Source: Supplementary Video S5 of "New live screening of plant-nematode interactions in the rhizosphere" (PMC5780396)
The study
The authors build small glass chambers filled with transparent soil (milled Nafion particles in a liquid of matched refractive index) and use light sheet biospeckle imaging and confocal microscopy to observe live free-living nematodes, extracted as mixed assemblages from local soil, in soil-like conditions.

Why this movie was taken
It is one of the confocal time-lapse sequences recorded to view nematode behaviour at high resolution. It shows a nematode with transparent soil particles saturated with Percoll, a silica colloid used to match the refractive index. The view is a single greyscale panel that looks like transmitted light, with no colour marker visible; the nematode species is not given. The system was a Nikon A1R with a resonant scanner for fast continuous recording. 303 frames; frame interval, magnification and scale are not stated for this movie.

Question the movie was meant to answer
How does a live nematode behave among the particles, and what, if anything, happens to its surroundings?

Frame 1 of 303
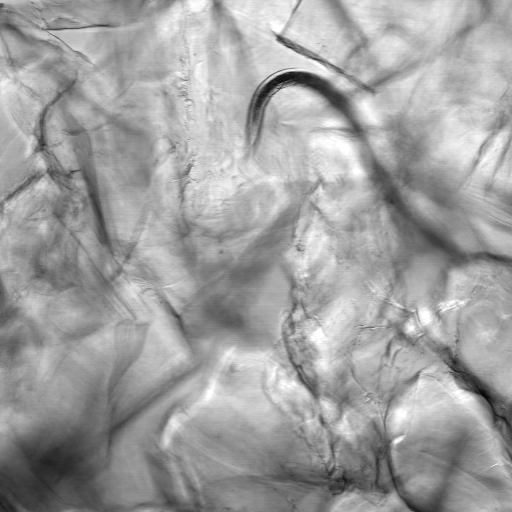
The living part of this system is a single nematode, threaded through pores between angular Nafion particles, with Percoll filling the gaps. A nematode has no circular body-wall muscle. In well-studied species, longitudinal muscles on the dorsal and ventral sides contract alternately against pressurised body fluid and an elastic cuticle, so bends travel along the body. Where those bends press on solid surfaces, they become thrust; against loose grains, the same force could shift the surroundings. The movie can therefore test whether the animal threads through existing pores, pushes particles aside, or stirs the fluid and debris around it.

At this moment the worm holds a deep hook near one tapering end, followed by a gentler opposite curve, which implies that the muscles are shortened on opposite sides in the two regions, or that the particles are holding the body in that shape. The hook lies near focus, showing a clear cuticle margin around dark, granular contents, probably gut or other storage tissue that scatters light. The rest blurs as it runs to a different depth, so the animal occupies the pore space in three dimensions. The visible tip shows no mouthparts or pharynx that would identify it as head or tail, and one frame cannot show whether the worm is crawling or resting.

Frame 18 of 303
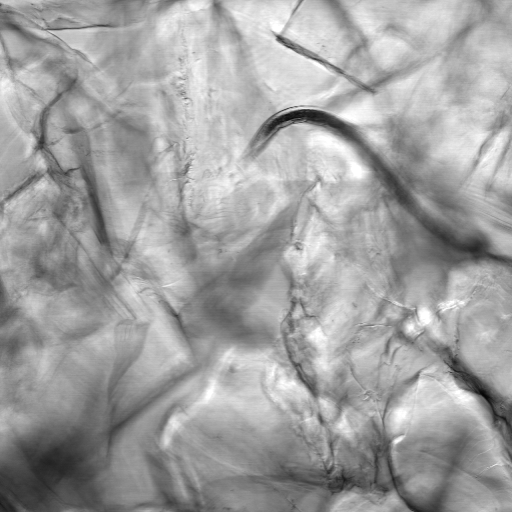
The worm is actively bending but making almost no headway, so this looks more like sweeping or probing than crawling. Its far half first swings inward and curls at the tip, then straightens and swings back out, while the hooked half barely changes. Late in the interval the hook opens quickly into a shallow arch, shifting the mid-body sideways as the near end stays in about the same place.

Bending in one half while the other holds its curve suggests regional control of the dorsal and ventral muscles, although contact at the near end could also steady it. Without firm contacts along the body, bending in fluid such as Percoll probably yields mostly sideways motion. The swinging end comes into view blunt and pale, lacking the dark granules that fill the rest of the body. That would suit a pharynx ahead of the gut, and so a searching head, but no mouthparts confirm it.

The inward swing nudges the soft-looking central particle, or loose cluster, beside it. This piece slides with the swing by about an eighth of a body width, slips back for a frame, then slides over again, while the surrounding particle edges stay put. The worm probably moves it by contact or by pushing Percoll. The wide swing corrects my earlier "threaded" description: much of the body lies in an open pore.

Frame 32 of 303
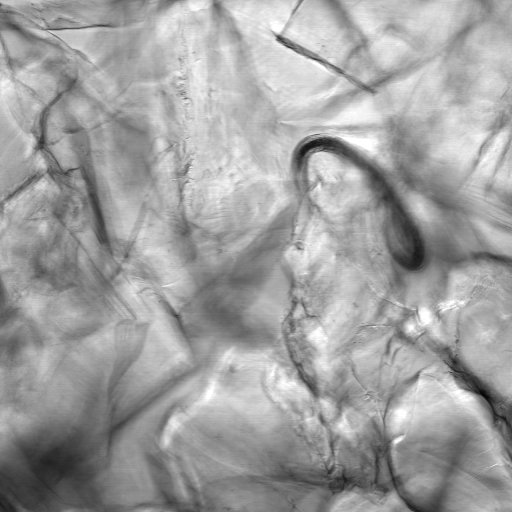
The worm goes from sweeping to folding up, with both halves now curled toward the same side. Its far half first turns outward, straightens, swings to the opposite side, then quickly doubles back into a tight hairpin. The doubling starts as a small curl at the far tip and passes up the body, as expected if a bending wave begins at that end. As the fold forms, the shallow arch at the other end closes into a deep hook. One continuous band of muscle, dorsal or ventral, has probably shortened along most of the body while the opposing side relaxed.

In well-studied nematodes, deep one-sided bends occur both in swimming strokes and in omega turns that reorient the animal, which in C. elegans begin with a head swing (PMC5030097). Either could fit, and how the fold opens should help separate them. The hairpin is blurred, so some of it may run in depth.

The near end is drawn inward by the fold, which weakens my idea that contact firmly steadies it. The central cluster slips back only slightly and the surrounding particle edges hold their positions, so even this strong bend spends most of its force on body shape and probably on the surrounding Percoll.

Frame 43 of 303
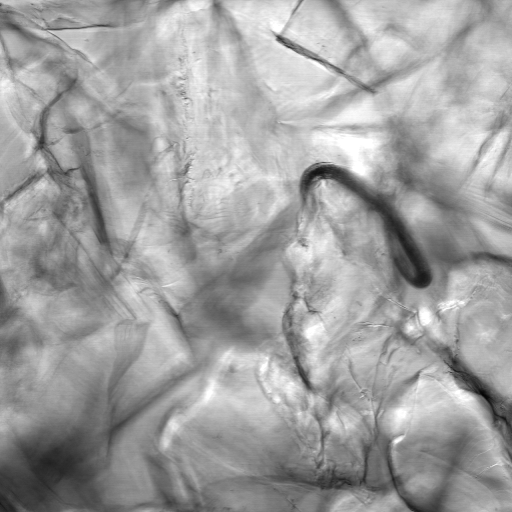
The worm holds its one-sided fold instead of reversing into another stroke, and repeatedly tightens and loosens it. The hairpin narrows, widens, narrows and widens again, then closes until its two limbs nearly touch, while the hook rocks inward, recovers and finally tightens. This suggests sustained contraction of one muscle band with fluctuating force, and weakens the ordinary swimming-stroke reading. An omega turn remains possible, but the worm has not opened the fold in a new direction. Resistance from the material it embraces could also be holding the posture.

That material now yields far more than it did to the first sweeps. As the mid-body presses in during the final one-frame squeeze, the central particle, or loose cluster, turns: its top moves slightly toward the hairpin side while its lower part swings away from it by about half a body width and the whole piece lifts toward the worm. Surrounding particle edges stay fixed. The worm is probably levering a loosely held piece, directly or by pressing on the Percoll. Whether it springs back will show if the matrix was rearranged.

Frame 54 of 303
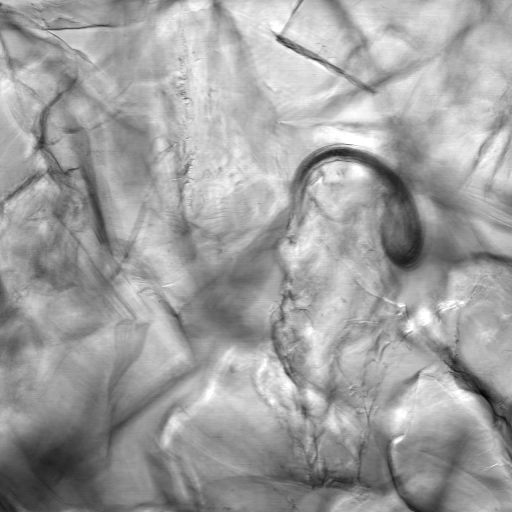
The worm keeps its one-sided fold, but in the last couple of frames it relaxes the sharpest part of it. At first only the doubled-back end works: its loop widens and then narrows again while the hook hardly moves, so muscle force is probably fluctuating there over a steady bend. Then the hook quickly opens into a broad arch and the loop widens and is drawn in toward the mid-body. The curvature spreads along the body without switching sides, so this is neither a reversed swimming stroke nor a completed omega turn.

The embraced particle or cluster barely moves during the loop's pulsing and shifts only when the arch opens. It then slides away from the hairpin side by about half a body width, the same way the near limb swings. This reverses the earlier slight tilt of its top, but carries its lower part further in the direction it had already gone, while neighbouring particle edges stay fixed. The piece is being pushed on, so it has not sprung back. The timing suggests that the hook and arch, more than the hairpin, load it here, and its altered internal lines suggest tilting or deformation as well.

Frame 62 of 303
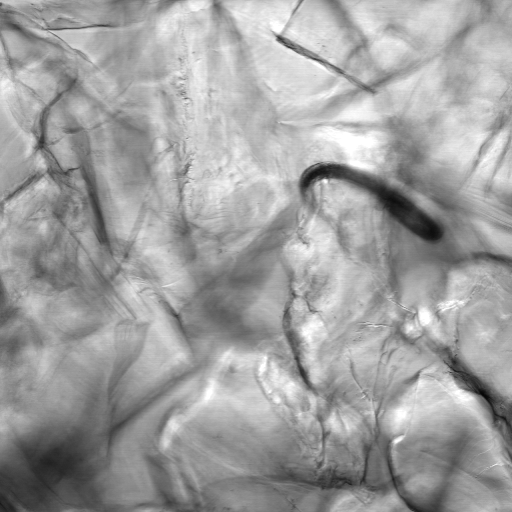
The worm lets its mid-body straighten while keeping sharp bends at the near end and the hairpin, so contraction is probably now concentrated in two regions instead of along one continuous arch. The mid-body flattens first as the near hook tightens and the loop's limbs close against each other, darkening where they overlap. After a brief hold, the folded limb swings outward as a unit, lining up with the mid-body. The hairpin itself has not opened, so an omega turn is still not completed.

The central piece returns toward the hairpin side by about half a body width, beginning slowly as the arch flattens and finishing in two quick frames as the hook draws in and the loop closes. It has largely stopped before the folded limb swings out; during that swing only its upper part slips slightly the other way. Closing of the hook therefore seems to reverse what its opening did, which supports the hook and arch as the main load. Pale lines between the near hook and the piece, with new creases inside, suggest a soft cluster being pulled or folded, possibly stuck to the worm, although pressure through the Percoll could contribute. The surrounding particles hold still, so the disturbance remains local.

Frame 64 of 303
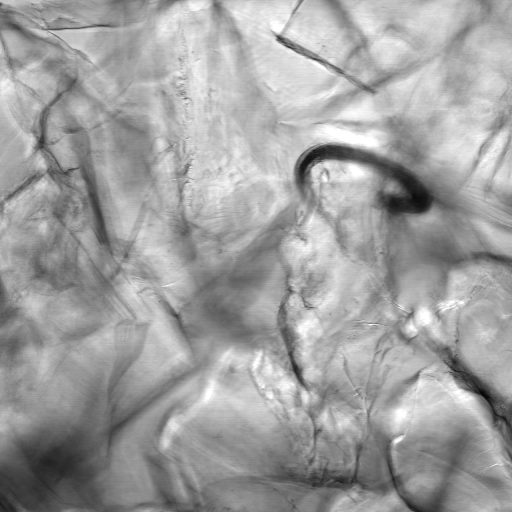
The worm reloads the bend it had just flattened: the mid-body bows outward again and the closed hairpin opens into a loop, with its folded limb reappearing beneath the body. The change is quick, followed by a slower tightening as the loop end draws back slightly toward the near hook. Both bends keep their original side, so this is another pulse within the fold, probably renewed contraction of the same muscle band along the mid-body with some relaxation at the hairpin. Since the limbs had overlapped, a roll about the body axis could also have exposed the loop.

The central piece responds at once: it shifts away from the hairpin side during the quick opening and about as far again during the drawback, undoing much of its last displacement. Its base moves more than its top, supporting rocking or shear over a simple push. This again pairs an outward-bowing arch with movement away from the hairpin side. Pale strands inside the hook rise with the re-arching body, which strengthens the idea of a link to the worm, although fluid drag could also move them. The neighbouring particles remain fixed.

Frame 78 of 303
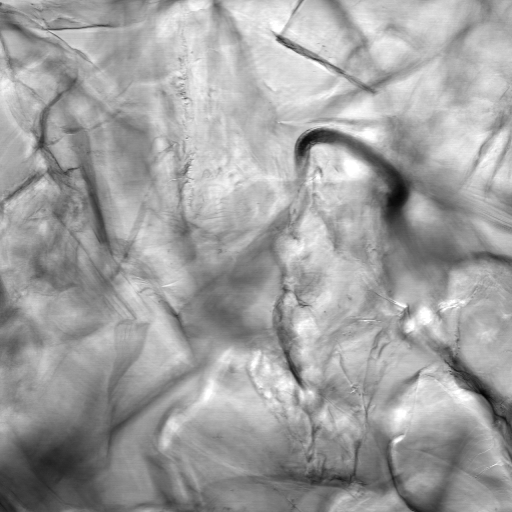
The worm now appears to undo the hairpin while keeping the near hook, so the strongly contracted muscle is probably relaxing at the far bend alone. After a short hold, the folded limb quickly withdraws from beneath the body as the arch rises. The limb then shrinks to a downward stub and dissolves into a faint shadow slanting away from the mid-body. That fits the far end swinging outward and into depth, but its tip is out of view and a deeper fold could look similar. An omega turn becomes more plausible, though the worm has not yet crawled off in a new direction.

As the arch rises, its far bend draws in toward the near hook. The central piece slides a further quarter to third of a body width away from the hairpin side, stopping within the first few frames, and its upper part narrows into pale strands reaching the worm's near end. It then stays still while the worm holds its pose, as expected if the worm's movement drives it, until its base slips back slightly in the last frame. This strengthens the case for a soft, attached cluster being tugged, although Percoll flow could contribute. Surrounding particles still hold firm.

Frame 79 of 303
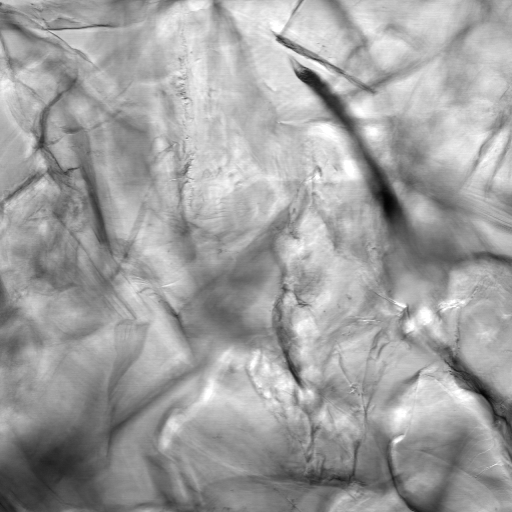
The worm releases its long-held bend between these two consecutive frames: the near hook, arch and remaining far bend give way to an almost straight rod. The contracted muscle band has probably let go along the whole visible body, allowing the pressurised body and elastic cuticle to spring straight, perhaps helped by contraction of the opposite band. The body swings about the region where it dips out of focus, which barely moves, so the rest is probably braced in a deeper pore. This is straightening in place, and an omega turn still lacks the crawl away.

The freed tip, now beside a particle edge, is a short clear cone beyond the dark contents. That could suit a tail, but without an anus or mouthparts in view it remains a guess.

The central cluster and its pale strands stay essentially still as the tip swings away, which weakens my idea that they were stuck to the worm; earlier contact or fluid drag now seems likelier.

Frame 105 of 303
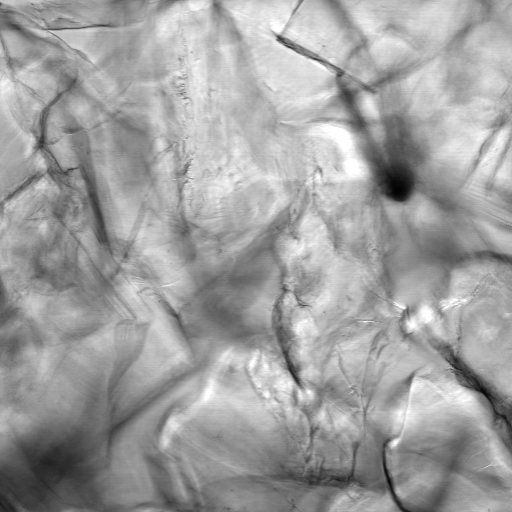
The worm folds again, this time in depth, so muscle on one side of the mid-body has probably shortened. The near half stays almost straight while the blurred far half fades from its slanting path. A dark knob then sharpens where the body turns along the line of sight, and a second, out-of-focus limb gradually appears alongside the first. This far-half movement corrects my idea that it was firmly braced in a deeper pore.

The near tip draws back slightly, looks rounded rather than conical, then shifts along the particle edge as this half also blurs. Tilting or rolling could explain the changed outline, which weakens the tail guess. The worm is refolding without crawling away, so the omega-turn reading loses support.

The central cluster stays nearly still, but on the far-half side two neighbouring grains part within two frames (86 and 87). One edges away from the worm while the other slides the opposite way and rocks, and grains beyond them shift slightly outward. So sudden and opposed a movement is less like gradual settling and more like something wedging between them, probably the hidden far half as it sinks into depth, although the contact is not in view.

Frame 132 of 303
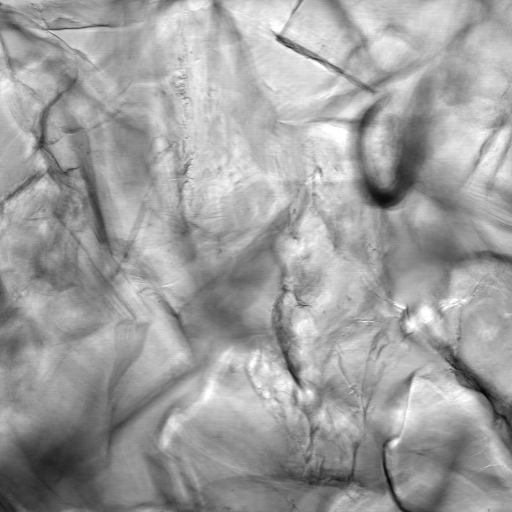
The worm rounds its folded body into a one-sided C, with the near half now bending toward the deep limb. The same muscle band has probably shortened along this half, extending the bend already present at mid-body. The dark knob broadens into the base of a U as the limbs separate, so the plane of the fold has probably rolled or tilted toward the focal plane, and some of the apparent opening may come from that turn.

The near tip curls inward and is held for a while, then draws away from the particle edge before the hook quickly relaxes into a slender, tapering end. This suggests the rounded outline I described earlier was partly a bend seen along its length, so the tail guess remains open.

The worm still gains little ground. The nearby particle edge, central cluster and recently shifted grain show no clear movement, so this bending is probably spent mostly on body shape and Percoll rather than on moving grains.

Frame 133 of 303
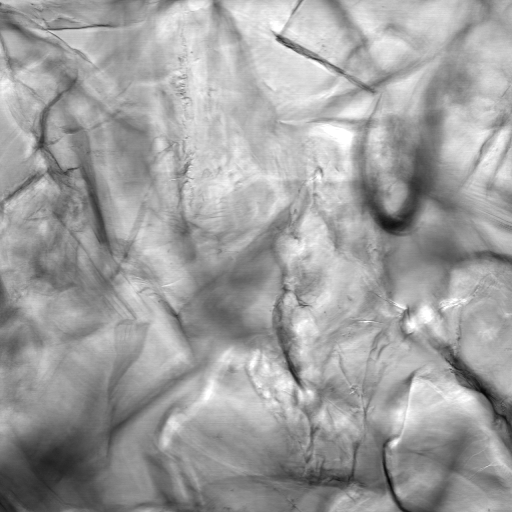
The worm abruptly shifts its U-shaped fold in a single frame without opening it. The base of the fold drops away from the near tip and slides toward the far-limb side, and the far limb moves outward with it. The limbs stay joined by a similarly tight bend, so the same muscle band is probably still shortened there.

The near limb now looks longer but blurred, which fits a roll or tilt that reduces its foreshortening while carrying it out of focus. The bend could instead have moved along the body toward the far end, or the whole loop may have slid deeper into the pore. The near tip is too faint to tell these apart: a thin line where it was could be the tapering end or an uncovered particle edge.

The particle edges beside the fold and the central cluster hold still, so the loop appears to move through open, Percoll-filled space. One quick shift is not yet evidence of sustained crawling.

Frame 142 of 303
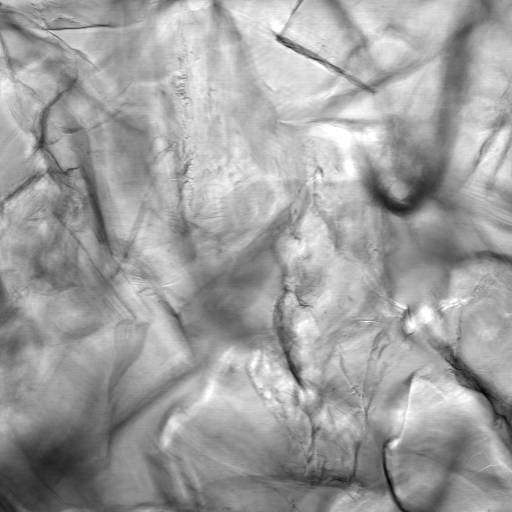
The worm loosens its tight U without straightening. The base first dips slightly, then quickly lifts and broadens into a J, which is mostly held before narrowing a little again. The shortened muscle band has probably relaxed partway at the bend, while the far limb straightens into a slender, even rod that leads out of the pore.

The near limb fades and shortens, so it is probably swinging into depth as the body rolls. Alternatively, the worm may be drawing its near half back around the bend toward the far limb; with neither end in view, that slide cannot be called crawling. The fine line I was unsure of disappears along with the near limb, which favours the worm's tapering end over a particle edge.

The granular patch inside the loop stays in place as the body moves around it, so it is probably debris or a grain surface. The central cluster and neighbouring edges also hold still, suggesting that this movement puts little force on the matrix.

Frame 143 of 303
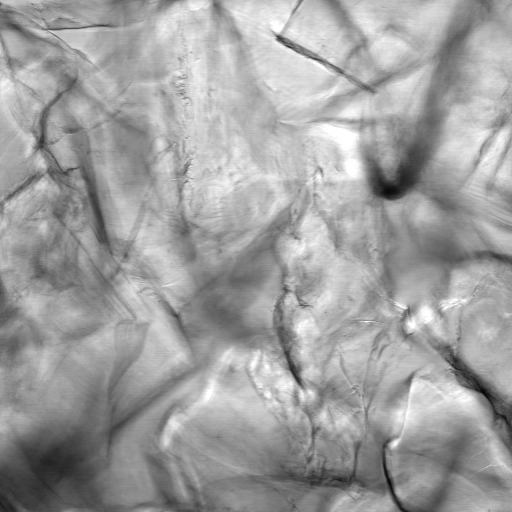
The worm snaps its loosened J back into a narrow V within one frame, so the partial relaxation I described did not last. The far limb swings in toward the near limb, pivoting about where it leaves the pore, and the base of the bend lifts slightly and shifts toward the near side. The muscle band inside the bend has probably shortened again, making this another pulse on the same side and not a reversed stroke.

Some of the narrowing may be a turn in depth: the base darkens, as expected if more of the body lies along the line of sight, and the far limb blurs. The near limb lengthens again, with faint thin lines above it that could be its tapering end. That return favours swinging into and out of focus over my alternative that the near half was sliding around the bend.

The granular patch, central cluster and particle edges stay put, so even this quick pulse moves no visible grain.

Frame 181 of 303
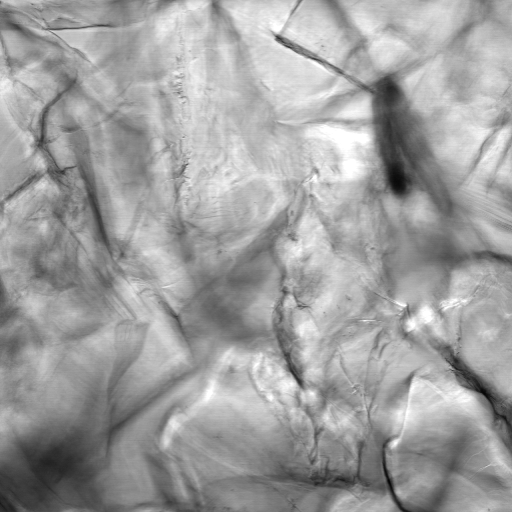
The worm gathers itself into a compact double fold, adding a second sharp bend where its far limb had led out of the pore. After briefly deepening the U, it quickly pulls that limb in, turning it back at a new dark knob beside the near limb. This corrects my picture of a far half simply leading away. The new bend seems to turn opposite to the first, so opposite muscle bands may be contracting in the two regions, although a coil in depth could look similar.

The posture is mostly held before the near end sharpens into a clear, pointed cone, then blurs away. That revives the tail guess and suggests its earlier blunt outline was foreshortening. The stack then swings upright and a slender limb emerges along its far side, probably by unfolding or rolling.

The central cluster's lower part steps by about a fifth of a body width toward the hairpin's former side, in a single frame (161) while the worm holds its pose. Particles on the opposite side of the field, away from the worm, twitch very slightly in that same frame. This looks like a sudden slip in the packed material or a jolt to the chamber, and less like slow creep or the worm's own push. The worm has repositioned locally, but sustained crawling is not shown.

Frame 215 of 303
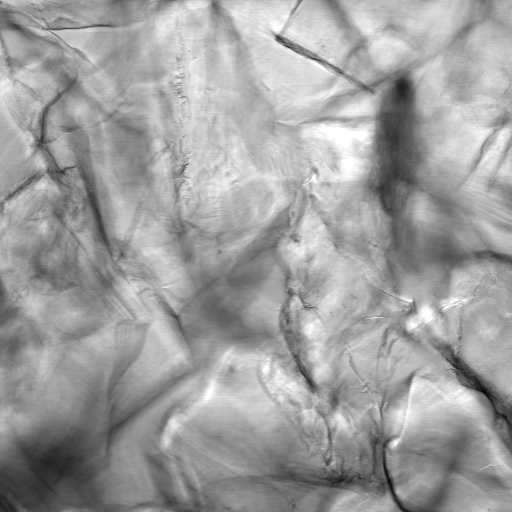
The worm opens its stack into a hairpin, reaches with one limb, then closes up again in the same pore. The limbs first part, each ending in a dark knob where the body probably turns along the line of sight. The knobs then disappear as a slender limb extends beyond the fold and curves toward a particle edge, suggesting that muscle there relaxes or the body rolls into the image plane. That limb is mostly held, then straightens and fades while the bundle narrows, probably by closing or rolling in depth. The top bend persists throughout, so one muscle band is probably still shortened there. The two-knob view makes my opposite-bend idea less certain, since a coil in depth could produce it.

The central cluster recoils just as the reaching limb arrives at the particle edge (198 to 200). Its lower part jumps at least half a body width toward the space beneath the worm and its top moves about a fifth, undoing most of the base displacement left by the early folding. So fast a return suggests a strained, soft piece letting go. The limb or the Percoll it pushes may have released it, though contact is not visible. Neighbouring particle edges hold still, and there is no sustained crawling.

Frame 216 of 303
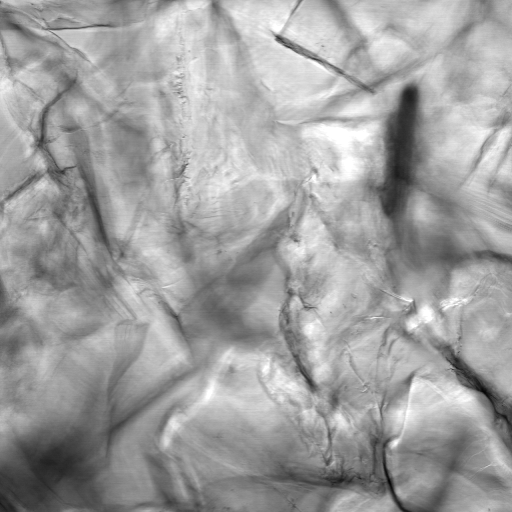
The worm snaps its folded bundle shut in a single frame, or turns it edge-on, extending the narrowing that had just begun. The broad, blurred stack becomes a slim, dark rod with a faint second edge along one side, as expected if limbs that lay side by side now overlap and their granular contents scatter light through a double thickness. Muscle inside the fold may have shortened further, but a roll about the bundle's long axis would look much the same, and the sharper outline suggests that some of the body also moved closer to focus.

The top bend tips sideways and drops slightly while the lower end stays almost in place, so the bundle pivots there. A deeper limb or contact with a grain could steady that end, though neither is clear. The central cluster and nearby particle edges do not move, so this quick turn loads no visible grain and gains the worm no ground.

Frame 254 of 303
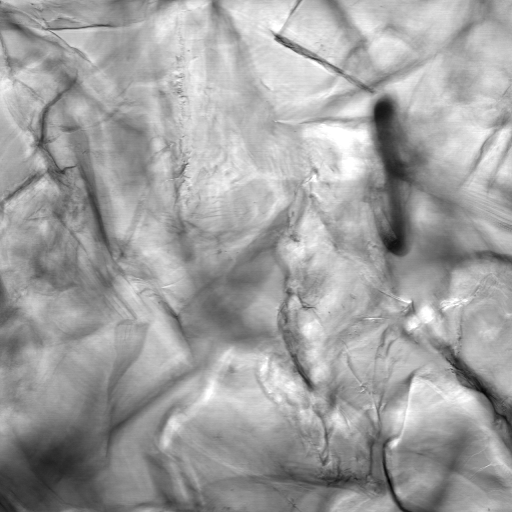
The worm extends its tapering end from the closed bundle, then folds that end back alongside itself. A clear, pointed cone first reaches beyond the lower end, and the pile lengthens as its top bend moves outward. The point then gives way to a rounded, dark end while the body stays extended, suggesting that the tip has turned along the line of sight. A slender, pale limb next appears beside the main one, so muscle on the inside of this turn has probably shortened to make a new hook. The worm finally draws both bends closer together and largely holds this compact posture. A blurred limb beside the mid-body suggests that more of the coil lies at depth.

The cone again fits a tail: the dark contents run almost to its tip, as gut would. No anus or mouthparts confirm it.

The central cluster's lower part steps away from the worm by about a sixth of a body width in the very frame that the cone shoots out along its flank (220), and then stays displaced. Its upper part moves much less and the surrounding particle edges stay fixed. The match in time makes a push from the extending end, directly or through the Percoll, the likeliest cause. The worm is still reshaping locally, without sustained crawling.

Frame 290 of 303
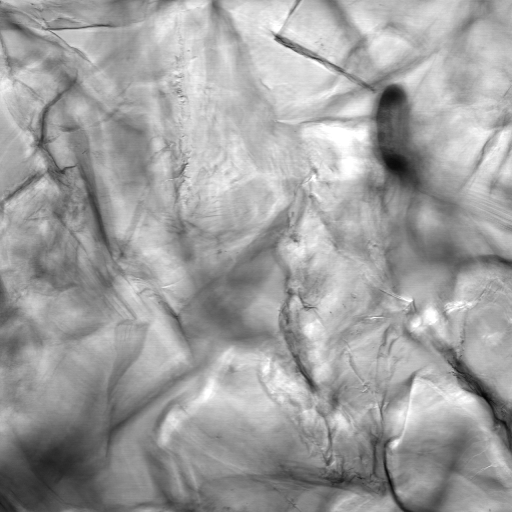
The worm gradually draws its extended, hooked end back into the coil, while its top bend stays in nearly the same place. The end keeps its small hook at first as the limb shortens steadily, then becomes a blurred stub and is lost beside a dark knob. Because the hook travels inward still fairly sharp, the worm is probably sliding along its own length, with the far part advancing into depth. Tilting could explain the late blurring, but less easily the early withdrawal. If the tapering end is the tail, this would be forward movement, the best hint of crawling so far, though the leading end is unseen.

The mid-body meanwhile broadens into two limbs, and a blurred side limb darkens and then condenses into the knob, as expected where a bend runs along the line of sight.

The central cluster's lower part springs back in one frame (258), as the withdrawal begins, by about as much as it was displaced when the end shot out. That supports an elastic piece held aside by the extended end. On the far-half side, the grain beside the pore creeps slightly, then is shoved away from the worm by about a fifth of a body width at 289, as a faint deep limb comes into view next to it. A push from that limb is probable, and it would mean the hidden part is still working against the grains.

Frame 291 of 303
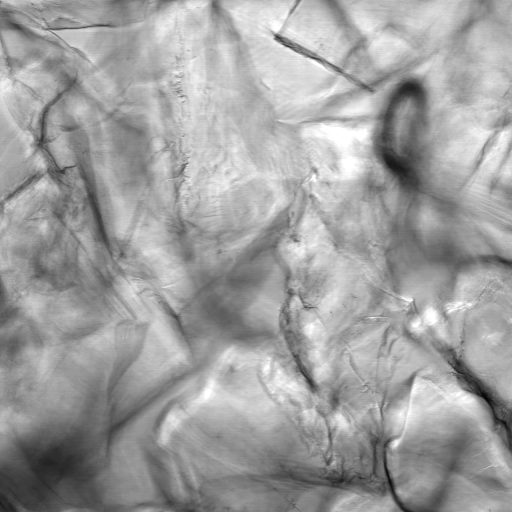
The worm springs its compact coil open into a narrow loop within one frame, reversing the kind of quick closure seen at frame 216. Its two overlapping limbs now lie side by side with a clear gap between them, while the top bend tips away from the nearby particle edge and the lower end stays almost in place. The contracted muscle inside the fold may have relaxed partway, letting the elastic cuticle spread the limbs. A roll or tilt that turns the loop toward the viewer would look similar, and the blurring of the previously sharp limb suggests that some depth movement contributes.

The lower dark knob stretches into a slanting streak, as expected if a body section that had pointed along the line of sight is tilting into view. The tapering end does not reappear, so this quick opening adds nothing to the hint of crawling. The central cluster and particle edges hold still, so the worm again moves mainly Percoll.

